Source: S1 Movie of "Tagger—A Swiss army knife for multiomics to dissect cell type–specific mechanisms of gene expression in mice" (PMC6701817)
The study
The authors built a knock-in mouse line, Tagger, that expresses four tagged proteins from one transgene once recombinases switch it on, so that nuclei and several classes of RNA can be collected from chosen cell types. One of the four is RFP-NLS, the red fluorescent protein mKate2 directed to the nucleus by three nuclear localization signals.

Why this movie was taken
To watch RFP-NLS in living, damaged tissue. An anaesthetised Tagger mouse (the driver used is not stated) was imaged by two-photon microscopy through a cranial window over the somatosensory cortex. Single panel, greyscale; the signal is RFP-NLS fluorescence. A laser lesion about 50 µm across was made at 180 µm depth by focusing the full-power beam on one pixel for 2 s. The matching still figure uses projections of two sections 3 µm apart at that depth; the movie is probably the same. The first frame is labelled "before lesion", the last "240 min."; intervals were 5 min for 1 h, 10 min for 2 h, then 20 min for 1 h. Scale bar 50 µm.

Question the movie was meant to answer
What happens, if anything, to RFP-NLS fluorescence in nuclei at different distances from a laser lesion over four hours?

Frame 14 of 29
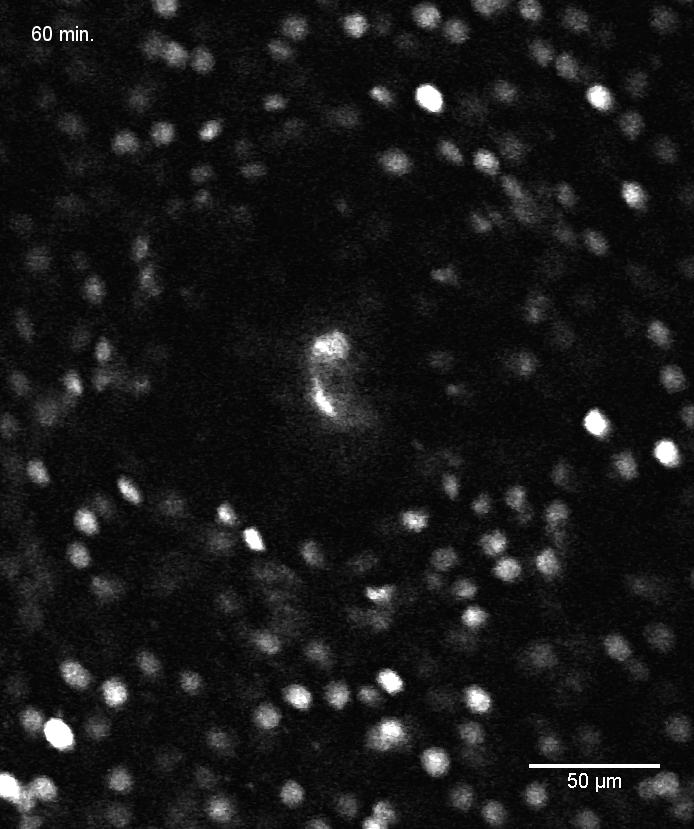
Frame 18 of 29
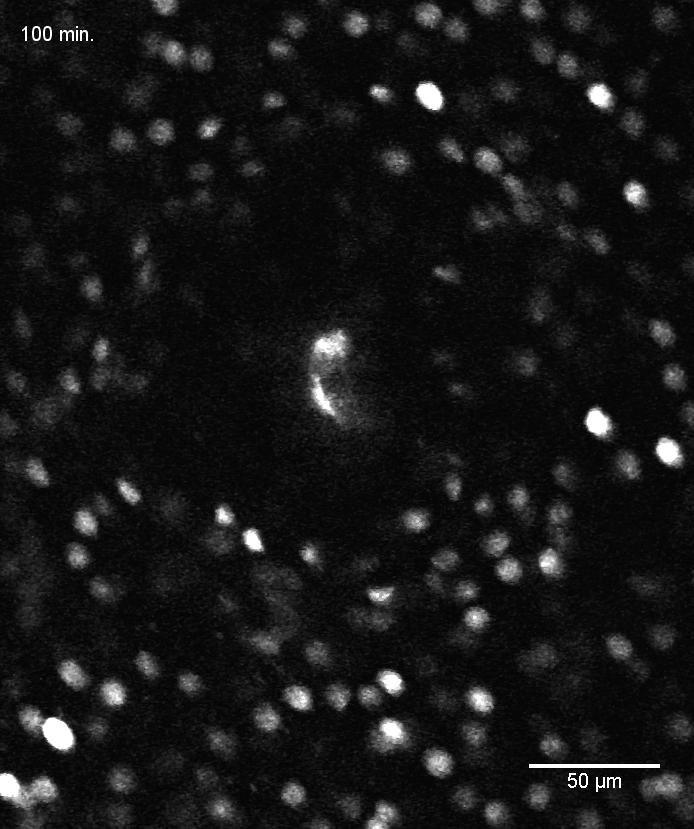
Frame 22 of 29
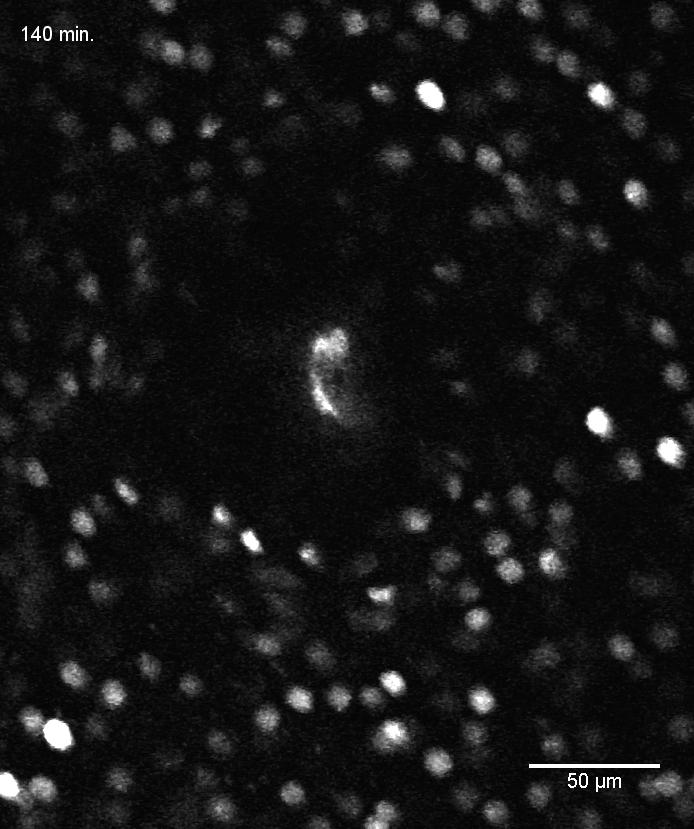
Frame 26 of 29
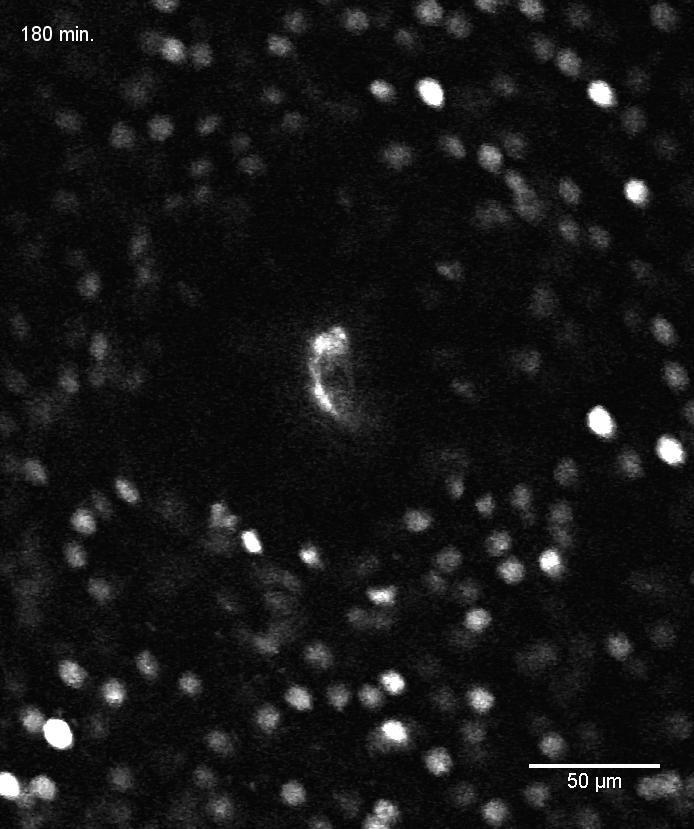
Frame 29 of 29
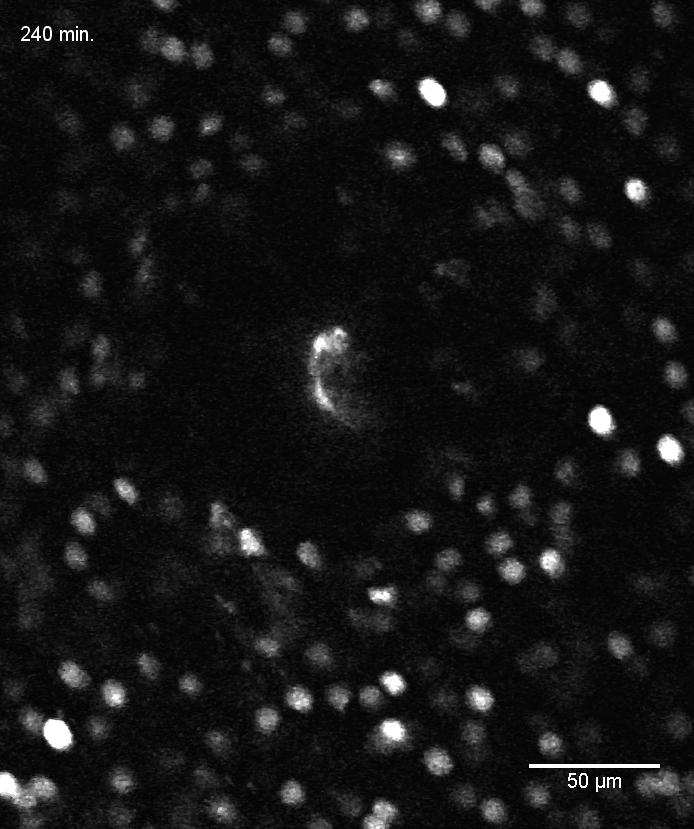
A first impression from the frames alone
Border nuclei lose their compact state one after another along the border, not outward from the lesion. Seen: all three are still compact at 140 min. The upper nucleus of the pair broadens from about 150-160 min and is ragged by 180 min. Its bright neighbour widens and becomes uneven at 220-240 min, and the next nucleus along softens at about the same time. The earlier notes looked for a radial front and found none; this order runs sideways, between cells at similar distance from the lesion. Inference: a dying cell may harm its neighbours through released contents, shared loss of blood supply or coupled processes. Equally, three cells with similar doses may simply fail at different times. Three nuclei and one sequence cannot separate these.

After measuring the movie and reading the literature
Three neighbouring shrunken nuclei loosen late
Near a laser burn in living mouse cortex, three neighbouring shrunken nerve-cell nuclei out of 27 followed at the border had widened beyond their earlier size by four hours, one first and the other two together, with nothing to show that one harmed the next.

What cannot be tested comes first. This is one lesion in one animal, shown as a two-section projection with no death dye or vessel label. Whether one cell harms another is therefore untested.

After the burn, neurons around the core shrink their nuclei within minutes. Three nuclei on one short arc, 60-62 um from the core and 15 and 22 um apart, later lose that compact form. At 240 min, 3 of 27 border nuclei and 0 of 35 distant ones were wider than they had been between 30 and 140 min, and the three are exactly those reported.

They are unequal. The upper nucleus, A, broadens from 150-160 min and is in lobes by 180: radius 2.35 to 2.92 um, larger than before the lesion, peak roughly halved. The third, C, fades and widens at 220-240 min. The middle one, B, is saturated; it is visibly uneven at 240 min, but its widening ratio (1.057) lies inside the distant range (maximum 1.067). B and C leave their own range only in the last frame.

The claimed order is not supported as stated. A leads by at least 40 min, but B and C change together, and C fades no later than B. Given that tie, the middle cell not being first is expected in two of three shuffles. A wider test, sustained dimming in 16 border nuclei, found no neighbour correlation (p 0.75). It would have caught a tidy front round the border, but not one with an hour of scatter (power 0.28).

The clustering survives better than the order. Three random border nuclei lie this close with probability 0.02, or 0.06 among the seven nearest the core, though the test followed the observation. My earlier counter-example across the lesion failed its own control and is withdrawn. Three dim nuclei elsewhere widened for a time at 150-180 min, which argues against an event confined to this arc.

I favour separate late failure of similarly hit cells (50%) over a shared local condition (27%), a local axial shift (13%, chiefly for B and C) or transfer between cells (10%). Transfer would run at about 0.25 um/min, some twenty times slower than ferroptotic waves in culture.

The paper already follows A from 140 to 240 min in S3 Fig D and calls the change compartmentalization in 'just a few nuclei'. B is cropped there and C lies outside; both appear unmarked in S3 Fig C. Condensation then fragmentation over hours is known from targeted photodamage of single cortical neurons. What is added is small: the two nuclei beside the published one also loosen by four hours.

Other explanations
1. Shared local condition (failing capillary, locally larger dose), about 27%. For: the clustering above; B and C change together. Against: no vessel signal to test it; faint nuclei 12-26 um from B did not clearly widen, but they are dim, out of focus and a weak test.
2. Cell-to-cell transfer, about 10%. For: A, then its nearest condensed neighbour B. Against: C, 22 um beyond B, does not lag B; 15 um in about an hour is about 0.25 um/min, some twenty times slower than ferroptotic waves in cultured cells (PMC11639682). Slower contact spread is not excluded.
3. Local tilt, axial shift or overlap, about 13%, mostly for B and C. For: two-section projection, no z-stack; B and C exceed their range only in the last frame, together, in one place; C brightens before fading. Against: 0 of 35 far nuclei and 0 of 24 other border nuclei exceed their range at 240; A becomes lobed and larger than before the lesion.
4. Bleaching or display scaling, negligible: far nuclei flat in sum and area from 130 min; about 20% field dimming near 110-120 min precedes the events.

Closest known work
Nearest: PMC6701817 (source, opened): same nucleus A at the same times. Left as new: B and C, the next two nuclei, widen by 240 min.
PMC5501159 (2Phatal, opened): single cortical neurons in vivo go through pyknosis, fragmentation and disappearance from about 2 h after nuclear-dye photobleaching, without effect on adjacent axonal boutons. Same: condensation then fragmentation over hours. Differs: chosen single cells, no burn border, condensation after hours not minutes.
PMC11639682 (opened): ferroptotic waves at 5.5 um/min in culture; far faster.
PMC11947162 (opened): contact-dependent ferroptosis spread between adjacent cultured cells; same idea, no brain lesion.
PMC7812510 (opened): propidium iodide signal grows around a cortical photothrombotic lesion over 4 h, analysed by distance, not neighbour order.
PMC3197572 (opened): laser microhaemorrhage in cortex, no dendrite degeneration; neighbour order of nuclei not found in the passages read.
PMC5690623 (opened): classes of nuclear condensation and necrosis in cultured neurons; no spatial order in the passages read.

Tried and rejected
A dim nucleus on the opposite side (x441 y271, 127 um from B) was first used as an independent site failing at the same time as B and C (ratio 1.098). Checked against its own history it fails: 2.69 um at 220 but 2.58 at 240, own earlier maximum 2.61. Withdrawn as evidence. Half-maximum area alone is noisy and hid B; replaced by weighted radius. High-pass texture did not register even A's visible raggedness, so it fails as a test. Other border nuclei (x67 y387, x417 y523) broaden or dim at 60-150 min without fragmenting; not counted. The 2% margin over each nucleus's own maximum was chosen after seeing the data.

